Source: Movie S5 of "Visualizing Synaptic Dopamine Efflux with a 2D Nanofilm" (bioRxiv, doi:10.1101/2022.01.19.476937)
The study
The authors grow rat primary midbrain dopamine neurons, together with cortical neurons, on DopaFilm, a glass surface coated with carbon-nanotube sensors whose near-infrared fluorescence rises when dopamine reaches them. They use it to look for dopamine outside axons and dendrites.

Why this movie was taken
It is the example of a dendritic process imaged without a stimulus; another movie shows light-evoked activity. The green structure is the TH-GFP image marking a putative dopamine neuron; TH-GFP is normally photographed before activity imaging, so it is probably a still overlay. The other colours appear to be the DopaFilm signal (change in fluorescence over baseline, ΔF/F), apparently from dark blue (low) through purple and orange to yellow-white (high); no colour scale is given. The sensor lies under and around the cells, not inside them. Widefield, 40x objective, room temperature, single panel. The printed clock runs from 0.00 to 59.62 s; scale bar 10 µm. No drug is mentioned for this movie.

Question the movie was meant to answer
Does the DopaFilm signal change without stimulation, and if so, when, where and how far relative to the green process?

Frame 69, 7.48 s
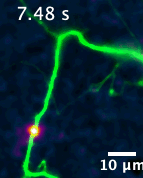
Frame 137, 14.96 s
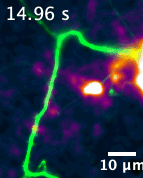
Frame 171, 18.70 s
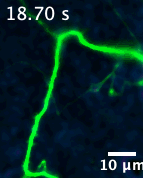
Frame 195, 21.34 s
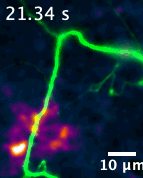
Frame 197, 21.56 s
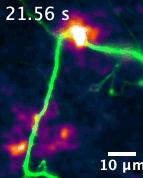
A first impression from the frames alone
A growth-cone-like ending releases strongly while the brightest nearby swelling stays dark. Seen: at 14.96–15.29 s the saturated focus covers the widened ending of the fine process, and other strong signal lies at the field-edge swelling. The compact, brightest GFP swelling a few micrometres away remains at or near baseline in these frames and in the sampled later frames. The ending, by contrast, brightens again at 16.94, 45.98 and 49.39 s. Its shape resembles a growth cone, but that identification is inference. Established: only a minority of dopamine varicosities appear release-competent in striatum, so a silent swelling is plausible; growth cones of some neurons can release transmitter before synapse formation. Inference: this may be release from a growing tip, or selective silence of one bouton, either of which would be worth describing.

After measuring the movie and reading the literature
Light-evoked hotspot on a loop, quiet swelling nearby
A small loop on a fine process of a dopamine neuron lights up while a bright swelling 6 µm away shows no signal of its own, but the loop is not a growing tip and the strongest event falls on a light stimulus that the paper marks in a figure, although the movie is labelled spontaneous.

The first reader saw a widened end of a fine TH-GFP process light up while a bright swelling nearby stayed dark, and suggested a releasing growth cone or a silent bouton.

What cannot be tested comes first: we have no calibration of the sensor under the swelling, no staining of either structure and no raw ΔF/F.

The contrast is real but is one loop and one swelling. The widened region is the centre of ten transients, nine within about 1 µm of one point. The swelling, 6 µm away, exceeds its ring by more than 10 grey levels in 0 of 544 frames, against 336 at the widened region. It is the quietest of 16 GFP points off the thick dendrite; yet a quarter of the field is as quiet. Overlay masking is excluded on the thick dendrite.

The growth-cone reading fails. The region is a small loop, and the process runs on to a dot and back to the thick dendrite.

The event also needs relabelling. Figure S11 shows this same cell. Its session 3 has an optical-stimulus wedge at about 14.7 s. Onsets measured in the movie match that session's traces, read by eye: 8 of 8 at the bend (ROI 3) and 3 of 3 at the field-edge swelling (ROI 5). So the movie titled spontaneous very probably contains a stimulus, and the reader's event, starting at 14.74 s, is probably evoked. The loop joins this event and the unstimulated one at 48.3 s, as do other sites, while the bend joins neither and fires at its own times. Action-potential drive is an inference.

The most likely account is a release site at or under the loop and a swelling that did not release in this minute. Against firm attribution, about half of the hotspot maxima (14-15 of 27; 8 with a looser label) lie 2.3 µm or more from label, and enrichment on label is weak (11 of 27 against 28% of area). An unlabelled fibre or an unresponsive film patch remains possible.

Points without their own signal occur in all three other movies opened, unevenly: 6 of 9 hand-picked in S1, 1 of 6 in S4, 5 of 22 in S6.

The paper already maps the loop hotspot and leaves the swelling outside it in Figures S10 and S11, and reports silent boutons in Figures 2 and 3 and release from fine and non-varicose dendrites. What remains is one unmarked example and a labelling discrepancy useful to anyone reusing the movie. Uniform dopamine, MAP2, VMAT2 and Bassoon staining, and the stimulus log, would settle it.

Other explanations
1. Growth-cone release, about 2%. For: widened shape. Against: process continues; 4-5 weeks in vitro. Motility untestable with a still GFP image.
2. Source is an unlabelled or dim neurite at the loop, about 20%. For: many hotspots off label, only weak enrichment on label. Against: fixed focus on the loop in 9 of 10 events.
3. Swelling releases but sensor beneath is insensitive or out of contact, about 15%. For: no calibration. Against: weak signal appears there in frames 137-138.
4. Event at 14.7 s is spontaneous as the movie title says, about 8%. For: movie title and legend. Against: stimulus wedge and trace match.
5. Overlay, flash or display artefact, about 2%. Against: a check, ΔF/F map, decay over seconds.
Rivals 2 and 3 concern different structures and may overlap.

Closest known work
Nearest: PMC9363124, published version of the source (opened). Same: silent TH-GFP boutons read as release-incompetent; release from fine and non-varicose dendritic processes; this cell and session (Figure 5-figure supplements 6, 7; animation 2). Left as new: only naming this one loop and swelling, and noting that the animation called spontaneous appears to include the stimulus.
PMC6754207 (opened): evoked and spontaneous somatodendritic release differ in need for RIM; slices, no single sites.
PMC11791356 (opened in passages): nanotube dopamine hotspots in cultured neurons; no growth cones or site-by-site silence in the passages.
PMC13476366 (abstract only): only a fraction of striatal boutons display exocytosis; slices.
PMC5813191 (abstract only): release from growing axons, general.
Pereira 2016 was seen only as a citation.

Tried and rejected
Growth cone: rejected on anatomy. Green hiding red: rejected. Repeated frames: none. Whole-field flash at frame 138: background red only 1.9. Swelling-specific release: 0 of 544 frames above ring by 10. My first statement that several S4 points are silent: narrowed, since only 1 of 6 passes the strict test. My first treatment of the event as unstimulated: withdrawn. Enrichment of hotspots on label: 11 of 27 against 28% of area, weak. Searches for dopamine release at growth cones found no match.

